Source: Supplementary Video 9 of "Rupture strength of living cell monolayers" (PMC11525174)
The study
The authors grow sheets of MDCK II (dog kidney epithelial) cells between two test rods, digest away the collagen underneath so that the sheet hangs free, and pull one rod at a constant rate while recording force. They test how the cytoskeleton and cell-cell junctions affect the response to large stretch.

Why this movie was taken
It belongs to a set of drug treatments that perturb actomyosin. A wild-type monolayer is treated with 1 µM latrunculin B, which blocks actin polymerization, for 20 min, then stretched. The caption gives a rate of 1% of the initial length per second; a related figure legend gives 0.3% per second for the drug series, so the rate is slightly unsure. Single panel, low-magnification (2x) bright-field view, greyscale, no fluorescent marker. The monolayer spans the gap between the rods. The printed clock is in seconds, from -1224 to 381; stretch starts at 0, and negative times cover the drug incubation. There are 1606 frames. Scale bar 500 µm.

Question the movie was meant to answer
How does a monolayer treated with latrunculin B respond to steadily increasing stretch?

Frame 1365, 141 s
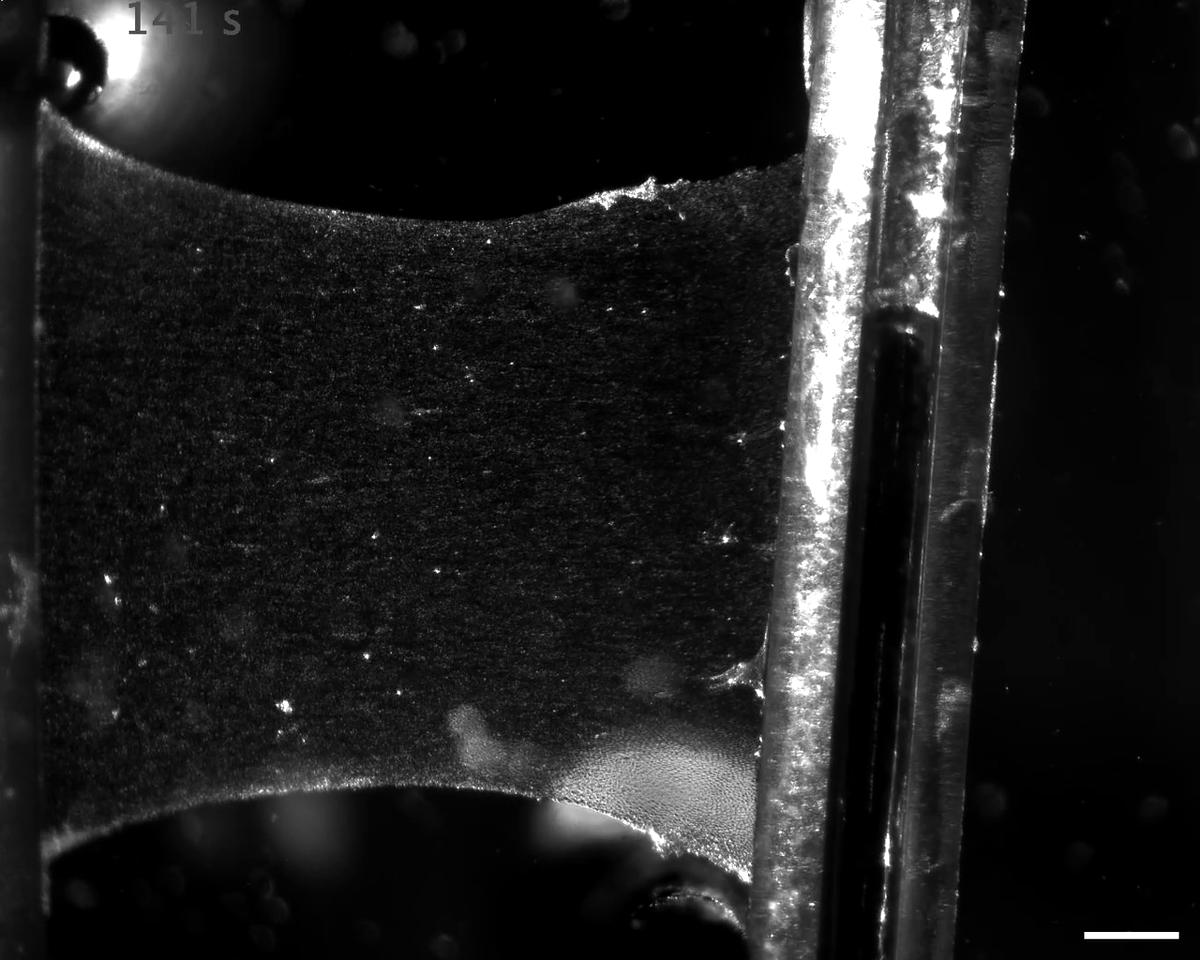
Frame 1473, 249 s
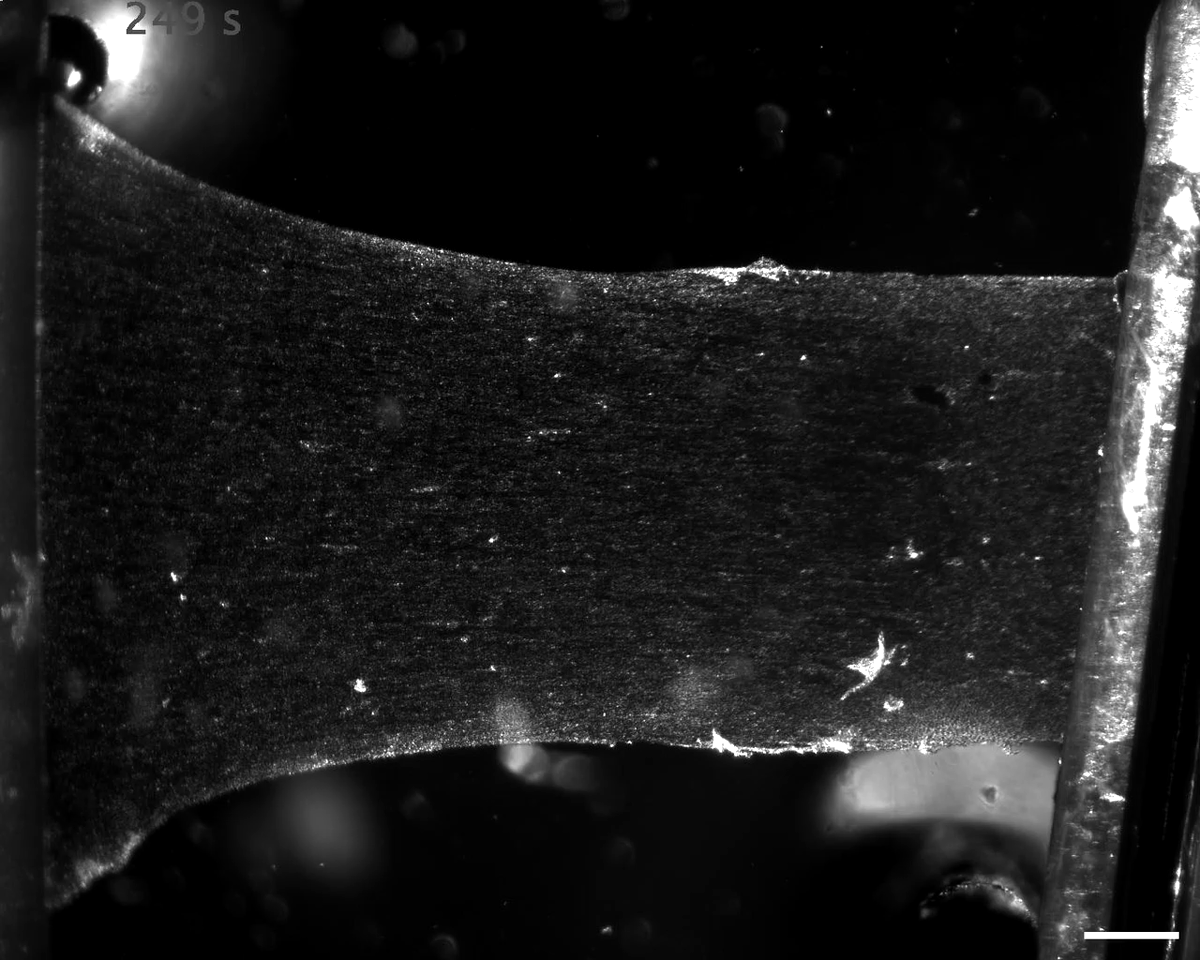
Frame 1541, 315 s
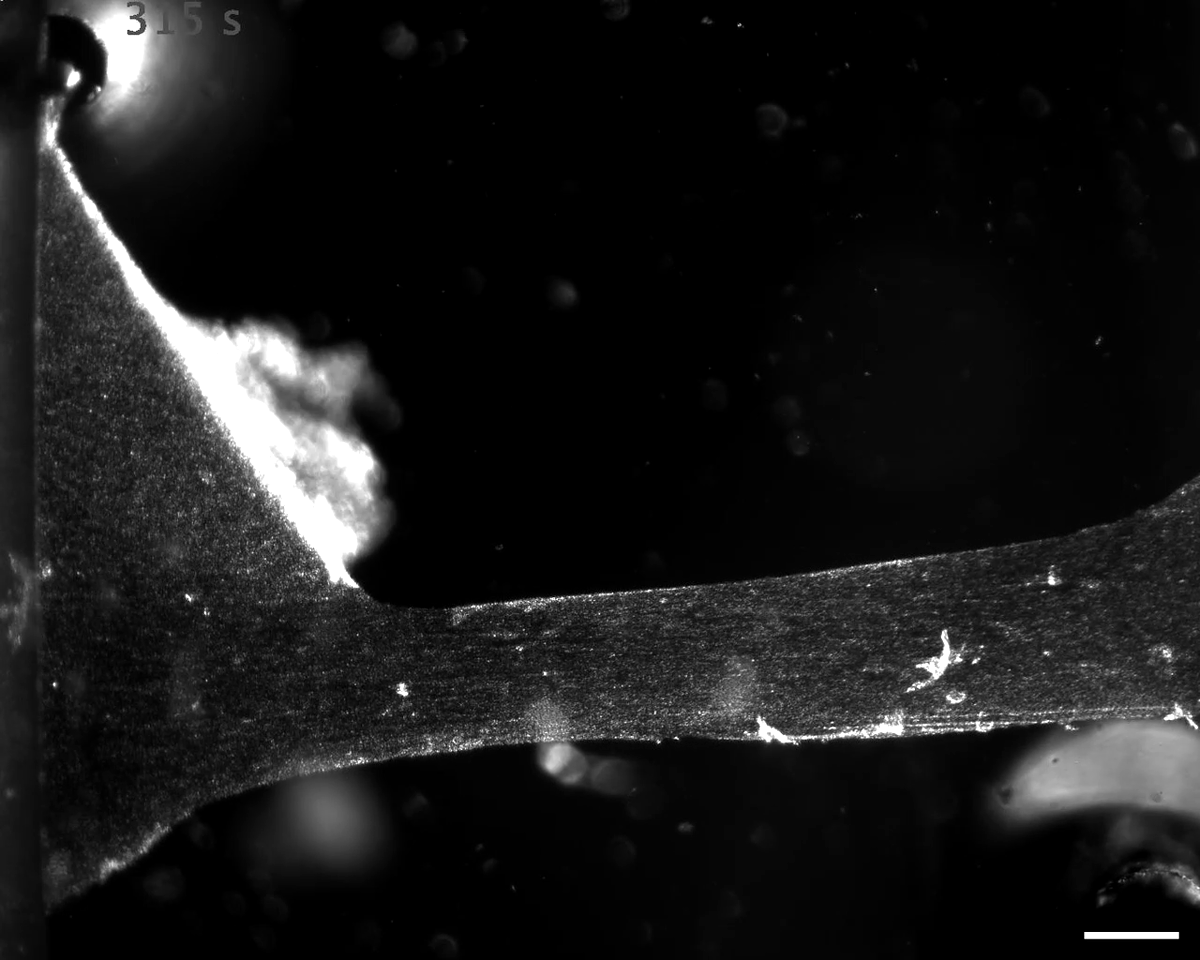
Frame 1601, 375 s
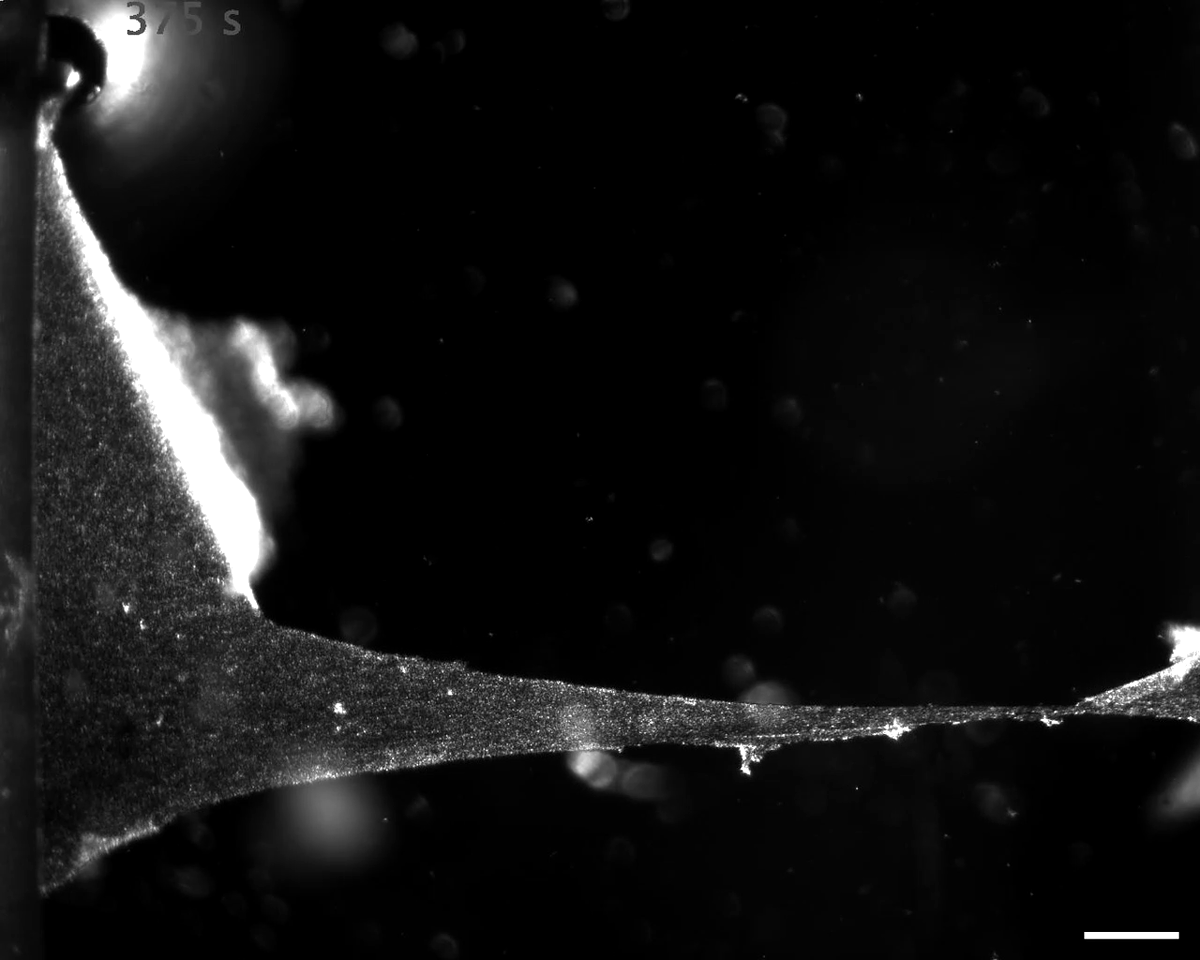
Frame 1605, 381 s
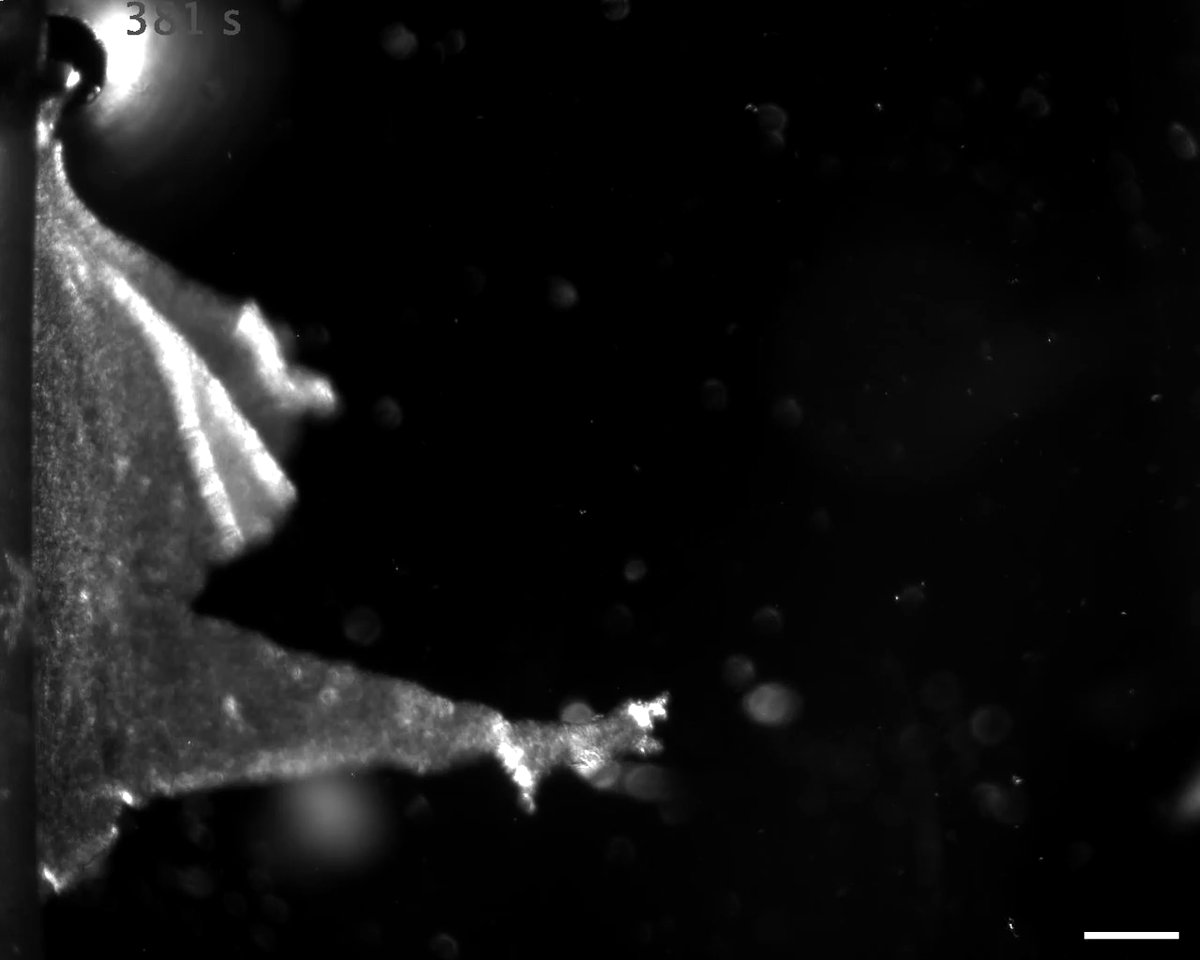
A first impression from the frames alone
A small hole grows slowly for about 12 s, then runs away within one 3 s sampling interval. The slit appears at about 234 s, stays small until about 246 s, reaches about 200 µm at 249 s with a smaller gap beside it, and is about 1.2 mm long at 252 s. The imposed stretch rate does not change. This resembles slow growth and merging of small gaps up to a critical size, followed by fracture driven by stored elastic energy. The critical length, a few hundred µm, spans many cells, so the tissue tolerates multicellular holes even with actin perturbed. Whether actin loss changes this critical size is not addressed in the background.

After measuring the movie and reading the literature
A dark spot precedes sudden tearing of tissue
In the one latrunculin movie, a faint dark spot in a stretched kidney-cell sheet changed little for about 12 seconds, became a clear hole of roughly 190 by 80 µm, and 3 seconds later was about a millimetre wide, soon after the nearby free edge had suddenly slipped; why is untested.

What could not be tested comes first. There is one latrunculin movie, sampled every 3 s, with no force trace and no cut holes. Cause and critical size are therefore out of reach, and the claim is limited to one event.

An epithelial sheet pulled to three times its length can fail at its free edge or from inside. This one failed from inside. The clock steps 3 s per kept frame and the rod moves steadily at 16.6 µm/s. A dark spot is visible at 234 s, stays about 100 x 40-50 µm from 237 to 246 s, measures about 186 x 80 µm at 249 s, and is about 1.05 x 0.85 mm at 252 s. By 255 s the strip to the upper edge has snapped.

The slow phase is weaker than the first reader wrote. The tracked place was no darker from 234 to 240 s than from 216 s, and until 243 s no darker than ordinary dark tissue. Only at 249 s does it match the level seen through the later hole. The sheet may have parted only at 246-249 s, though blur could hide a narrow slit. Nor did the visible neighbouring gap merge: it is still separate beside the millimetre hole.

The free edge slipped about 150 µm at its rod corner between 228 and 237 s, when the spot appeared. Load transfer is possible, but this is a single pairing; I did not measure slip elsewhere, and the opening came 12-15 s later.

Tearing driven by stored tension remains the likeliest account of the last step, since imposed stretch adds about 1% in 3 s. Smooth acceleration without a threshold fits nearly as well.

Of four other ramps, one (DMSO) has an interior hole, which accelerates more gradually and from a larger size; WT, blebbistatin and calyculin ramps fail from the edge in the frames viewed. In an unstretched calyculin sheet, holes of hundreds of µm enlarge over minutes and merge, seen at 60 s steps. Size alone probably does not decide runaway.

The paper reports occasional bulk cracks, first defects at peak tension, intermittent advance, and rupture values under latrunculin (n = 4) not different from DMSO, and leaves in-plane propagation to future work. What is left as new is one timed sequence, a new instance of known behaviour. That actin loss lowers the tolerated hole size rests on one movie per condition and is unlikely.

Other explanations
Probabilities overlap; several can hold together.

1. Merging of small gaps to a critical size (first reader): 10%. For: two gaps lie close at 249 s; holes do merge in unstretched calyculin and the paper says so. Against: the second gap is still separate after runaway. Merging of unresolved cell-scale gaps is not excluded.

2. Smooth faster-than-exponential growth, no change of regime: 40%. For: ln(area) gain per 3 s is about 0.2, 0.2, 1.05, 4.1 from 240 s; DMSO accelerates over several samples. A single exponential does not fit, but early areas are threshold-limited. Not separable at 3 s sampling.

3. Early spot is a groove, thin patch or out-of-focus feature, and the hole opens at 246-249 s: 45%. For: no darkening from 216 to 240 s, older dark border. Against: the hole opens at the tracked place, and blur could hide a slit.

4. The big hole is unrelated to the 249 s hole: 5%. The 249 s hole lies where the 252 s hole opens.

5. Stage jump, focus change or splice: 3%. Rod track and clock are regular.

6. Actin loss itself causes the sudden failure: 10%. DMSO shows a related event, and the paper finds rupture tension, strain and time not different from DMSO (n = 4 against 9).

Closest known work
PMC11525174 (source; opened) is the nearest: same sheets; bulk cracks, first defect at peak tension, intermittent advance, calyculin hole growth and merging. Left as new: one timed sequence under latrunculin (edge slip, spot, hole, opening within 3 s). No critical size is established.

PMC13370384 (preprint; passages opened): MDCK islands at 38% biaxial stretch; moderate blebbistatin reduces cell-cell contact rupture. No hole growth over time in what I read.

PMC13469578 (passages opened): simulated spontaneous holes in active monolayers on substrates. No ramp stretch. It cites the Trichoplax ductile-to-brittle paper (Prakash 2021), which I could not find and did not open.

PMC6458407 (abstract only): pores in a lipid bilayer grow above a critical radius; same concept, different material.

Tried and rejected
Held frames: rejected, tissue moves in each kept frame and the clock steps 3 s. Stage jump at 231-234 s: rejected, rod track smooth while the edge drops. Backward tracking of the spot: weakest match 0.64 (1474 to 1471), otherwise 0.69-0.98. Low-threshold segmentation before 237 s returns tissue texture, so not used. Darkness test of the early spot came out negative until 246 s. Automatic DMSO hole segmentation not attempted, contrast uneven. Critical length not extracted. Correction to my first draft: a 72x54 µm region I gave as the second gap is a different dark patch; the gap is 37x22 µm.

